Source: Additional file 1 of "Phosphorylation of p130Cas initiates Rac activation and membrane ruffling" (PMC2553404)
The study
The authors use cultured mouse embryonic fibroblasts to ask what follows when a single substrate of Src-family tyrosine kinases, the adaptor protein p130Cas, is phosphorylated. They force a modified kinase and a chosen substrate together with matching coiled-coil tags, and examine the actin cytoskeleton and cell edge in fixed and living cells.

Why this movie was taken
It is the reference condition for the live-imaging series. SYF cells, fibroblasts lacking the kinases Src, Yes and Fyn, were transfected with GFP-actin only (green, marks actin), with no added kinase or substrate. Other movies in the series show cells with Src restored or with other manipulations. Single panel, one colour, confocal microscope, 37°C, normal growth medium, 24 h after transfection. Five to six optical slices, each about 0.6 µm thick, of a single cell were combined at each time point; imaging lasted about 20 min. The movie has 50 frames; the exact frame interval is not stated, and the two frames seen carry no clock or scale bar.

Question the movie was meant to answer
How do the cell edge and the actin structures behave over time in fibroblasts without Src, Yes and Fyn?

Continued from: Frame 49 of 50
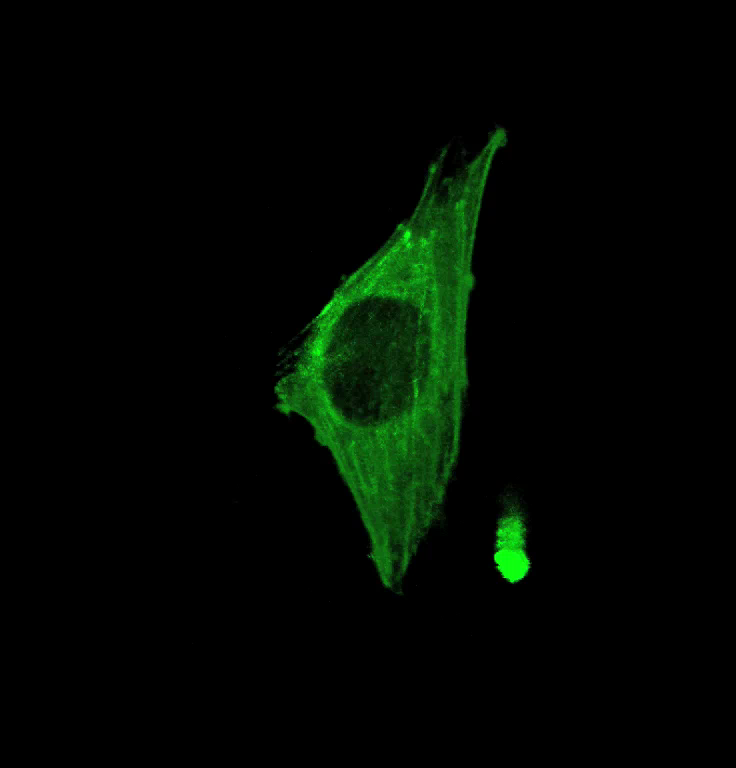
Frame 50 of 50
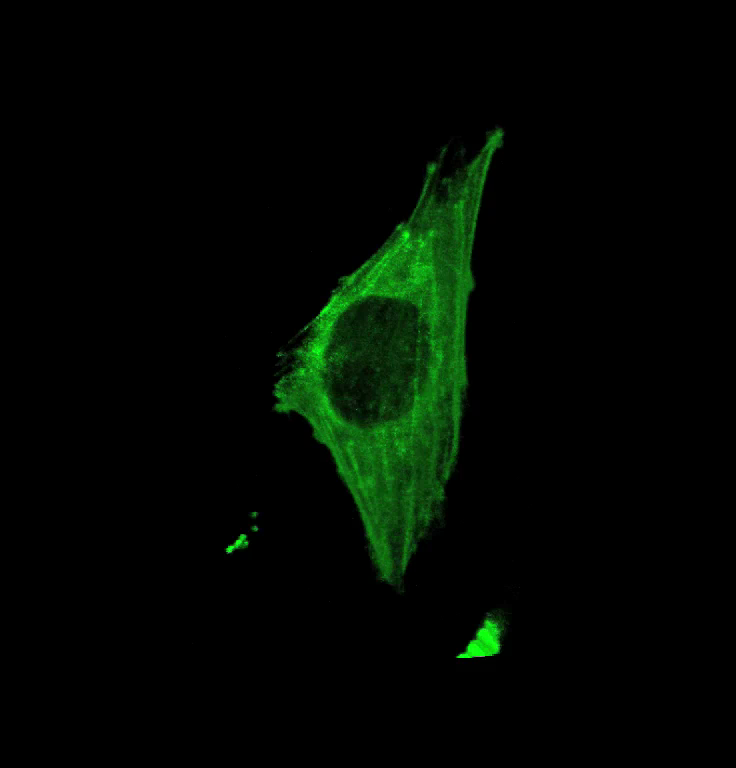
The cell ends the movie anchored and under tension, still probing its edge without advancing, and slightly smaller than it began: its imaged area has fallen by about 8%. In this last step, the flank of the tapered end away from the side corner keeps its ragged GFP-actin fringe, while the nub on the opposite flank disappears. The side corner keeps its lobed stub and fills in a little on the side toward the fork, around the fine fibres there, and the bulge below it remains. These small additions last longer than the spikes, but they do not carry the corner outward. The knob on the longer fork tip becomes smaller and more ragged.

The far nuclear fibre dims, perhaps from a slight focus change, while the long bundles stay in place.

Over about 20 minutes, protrusions formed without Src, Yes and Fyn but stayed small, and most were brief; the longest-lasting one, at the fork, was also drawn back. No broad lamellipodium spread. Weak Cas–Crk–Rac signalling and slow adhesion turnover could explain this, but testing that needs the restored-kinase cells.

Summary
This fibroblast keeps its shape because contractile actin bundles probably pull against a few adhesive corners. GFP-actin marks those bundles and the tense cables along the curved edges between corners. Times assume about 25 seconds per frame.

From 0 to 8 minutes (frames 1–21), the blunt end tapers, the longer fork tip starts to extend, and a band brightens beside the nucleus. Between about 8 and 14 minutes (frames 21–34), the side corner draws in, leaving dots and fibres that suggest a yielding attachment, while a thin sheet fills in along the longer fork arm. From about 15 minutes (frame 37), this reverses: the fork tips and nearby bundle ends are drawn toward the nucleus, the longer tip by about an eighth of the nucleus's length. Near 16 minutes (frame 41), spikes and a small web form below the side corner, but most of this is gone by about 18 minutes (frame 44). During the last two minutes (frames 45–50), spikes and a narrow strip come and go within one or two frames, while a faint fringe and small bulge last longer. The longer fork tip finishes near where it began, and the shorter one drawn in. The cell does not migrate, and its imaged area shrinks by about 8%.

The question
In this cell, without Src, Yes and Fyn, the edge remains active but makes only small, local protrusions, and retraction slightly outweighs them. Frames 1, 21, 41 and 50 show a largely kept outline and persistent long bundles. Frames 14–34 show the longest-lasting protrusion, at the fork, and frames 37–50 its withdrawal; frames 41–44 and 47–50 show briefer ones. No broad lamellipodium appears.

The movie answers the question partly. The Src-restored cell in the companion movie is visibly livelier, with spreading, ruffling lobes: over six frames it adds new edge worth about 9% of its area, against under 2% here. Reduced motility of SYF cells has also been reported (PMC7912711). But this is one cell each, and the comparison cannot show that p130Cas is involved; that needs many matched cells.

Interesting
1. The fork end slides inward as a unit after about frame 36. Tips and bundle ends move 10–16 pixels, the nucleus about 6, and the opposite, tapered tip hardly at all until the last frames. This gradient suggests adhesions slipping under tension rather than stage drift. Fairly sure of the movement, unsure of the cause. Test: image paxillin with actin, then inhibit myosin II.

2. A fibre persists across the nucleus, near its far margin, from about frame 28 to the end. It may be a perinuclear cap bundle that presses on the nucleus, or a basal stress fibre beneath it. Fairly sure it persists; its height is unknown. Test: separate optical slices with a nuclear-envelope marker, then laser-cut the fibre.

3. Protrusion at the side corner follows its retraction and coincides with the start of retraction at the fork (frames 35–41). Tension released or redistributed within the cell may permit local actin assembly, but one sequence could be coincidence; low confidence. Test: laser-cut the edge cable while imaging Arp2/3 and a Rac sensor, comparing Src-restored cells.

